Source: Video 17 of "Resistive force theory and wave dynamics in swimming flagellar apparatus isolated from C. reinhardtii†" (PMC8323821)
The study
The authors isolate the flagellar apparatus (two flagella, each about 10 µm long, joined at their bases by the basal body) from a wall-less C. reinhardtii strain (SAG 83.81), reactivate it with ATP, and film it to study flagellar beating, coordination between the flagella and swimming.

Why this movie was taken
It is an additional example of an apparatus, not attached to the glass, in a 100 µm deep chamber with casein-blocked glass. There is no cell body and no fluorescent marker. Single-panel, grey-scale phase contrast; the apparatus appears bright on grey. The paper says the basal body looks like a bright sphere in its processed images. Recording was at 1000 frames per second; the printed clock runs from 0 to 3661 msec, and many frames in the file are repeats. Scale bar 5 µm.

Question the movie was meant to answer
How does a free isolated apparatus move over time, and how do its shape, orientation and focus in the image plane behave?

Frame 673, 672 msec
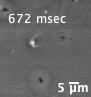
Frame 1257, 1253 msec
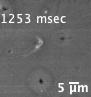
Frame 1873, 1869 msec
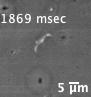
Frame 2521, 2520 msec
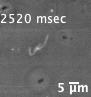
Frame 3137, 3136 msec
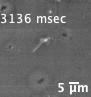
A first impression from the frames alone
The side bump keeps one image direction in opposite half-turns, so it probably projects along the turning axis and needs no roll. The bump lies on the outer side of the less active flagellum when that flagellum points lower left (frames 210, 315, 1780, 3246). It lies on the inner side when the flagellum points upper right (frames 1047, 1152, 2513, 2618). In both sets it is displaced toward the upper left of the image, roughly perpendicular to the line along which the apparatus spreads. A feature lying in the plane of turning would rotate to the opposite image side after half a turn, whereas one standing out of that plane, along the axis, would keep its image direction. This accounts for the apparent side switch that note 8 attributed to possible roll. An out-of-plane projection would also make the body three-dimensionally asymmetric. It could be a rootlet or other basal fibre, an attached fragment, frayed doublets, or an out-of-plane loop of the axoneme.

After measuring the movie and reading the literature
Side bump sticks out of the turning plane
In one isolated pair of algal flagella, a small bump near the base stays on the same picture side through all five half-turn passes, and its path fits a solid object turning about one tilted axis with the bump standing about 1.1-1.4 µm out of the turning plane, so rolling is not needed.

This isolated flagellar apparatus has one strongly beating flagellum and one nearly straight one, with a small bump beside the straight one's base. The first reader saw that the bump stays on the upper-left side whichever way the apparatus points, and proposed that it stands out of the turning plane, so that no roll is needed.

Limits first. This is one apparatus over about 2.5 turns. All five other movies opened were simulations, and depth was not imaged. The bump's path alone cannot exclude roll: a roll at half the turn rate fits it just as well. A hold-out fit that ignored the rest of the body also failed. The case against roll needs the turning axis from another part of the body.

The observation holds. Averaged over one beat, the bump is distinct in five of five visible half-turn passes. Its direction from the traced flagellum is 88-139° in 32 of 32 averages. The bow of the arms, an in-plane feature, changes side: 25 of 25 lower-left averages have one sign, though weakly, and 7 of 8 upper-right ones the other. Measured from the basal spot, however, the bump does turn with the body, around an ellipse whose centre is displaced along its short axis. A point off the turning plane should do this.

The tip of the straight flagellum gives the same axis as the bump in both turns: azimuth 120° and 119° in the first, 133° and 135° in the second, tilts 64-66°. With the axis fixed from the tip, each half-turn predicts the bump in the other to 0.48-0.86 px; with no offset the error is 2.95-4.31 px, in four of four tests. Rolling at half the turn rate or faster then fits worse in both turns, although a slow roll of a tenth of the turn rate would go unseen. The bump lies about 2.5 µm from the spot and about 1.1-1.4 µm out of the plane. Some of this could be displacement of the spot itself, since the tip is offset by 0.5-1.1 px too.

What is seen is an image path; the depth is inferred. The bump's nature and any effect on swimming are untested, and an attached fragment or leftover basal material is the plain guess. The source paper reports 3D tumbling in eight apparatuses without measuring it, and none of its figures or supplementary pages viewed shows this recording. Non-planar beating is known from live cells. I found no printed report of such a bump, but the original isolation papers were not available.

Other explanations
(a) In-plane bump, no roll: rejected. Misfit 1.9 px in turn 1 and 1.56 px in turn 2; hold-out errors 2.95-4.31 px, 4 of 4. 2%.

(b) In-plane bump brought round by roll: cannot be excluded from the bump alone, but those fits need periods of 1.73-1.85 s and a different tilt (k 0.59), which disagree with the tip (1.45 s, k 0.41-0.44). With the tip axis fixed, roll at half the turn rate or faster fits worse in 2 of 2 turns. The bow reversal also speaks against it, weakly in the lower-left half. 6%.

(c) Two different features in the two half-turns: one rigid point predicts each pass from the other to within 0.86 px, but the bump is not followed through the merged phases. 4%.

(d) Halo or processing artefact: it moves with body phase, recurs in every turn and is far above noise. Under 2%.

(e) Identity (rootlet or basal fibre, attached fragment, frayed doublets): untested at 0.5 µm/px. An attached fragment or leftover basal material is the plainest. An axonemal loop is less favoured, because the traced flagellum runs continuously beneath the bump.

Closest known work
Nearest: PMC8323821 (source; opened). Same: isolated apparatus, some swimming in 3D. Differs: the 3D cases are described as tumbling and not measured. Left as new: in 1 apparatus, a measured single tilted turning axis and a fixed out-of-plane bump.

PMC7617974 (opened, passages). Same: non-planar Chlamydomonas beating, and it cites work showing isolated reactivated axonemes beat in 3D. Differs: live cells and tilt of the beat, not a fixed protrusion on an isolated apparatus.

PMC6070942 (opened, passages). Describes basal-body fibres and microtubular roots that could supply a protrusion; no swimming isolated apparatus in those passages.

PMC10004597 (search result only). Simulated flagellum-driven beads and attachment geometry.

The original Hyams and Borisy papers did not appear in the searches and were not read, so a description there cannot be ruled out.

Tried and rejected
Went against or was uninformative:
- Seven-parameter hold-out without the tip axis: 2.42 px, and the offset fell to 1.0.
- Roll at half the turn rate fitted the bump alone slightly better than no roll, 0.49 against 0.55 and 0.53 px; roll at the full rate gave 0.50 in turn 1 but 0.72 in turn 2.
- Roll at 0.1 of the turn rate is indistinguishable from none.
- Bow control: one upper-right average (2699) has the wrong sign, and lower-left values are near zero.
- Zero offset with free axis drift collapsed to an unphysical solution (k 2.4, period 2899) and still missed by 1.31 px.
- In turn 2 the no-roll fit with the tip axis fixed split the offset unusually (a -3.2, d 4.3 px); the division between in-plane and axial parts is looser there.
- Beat spectrum of the spot was uninformative at 7-frame sampling.
- Spot brightening near 650-800 and 2150-2300 fits overlap by the bump, but end-on flagella could do the same, so it is not counted.

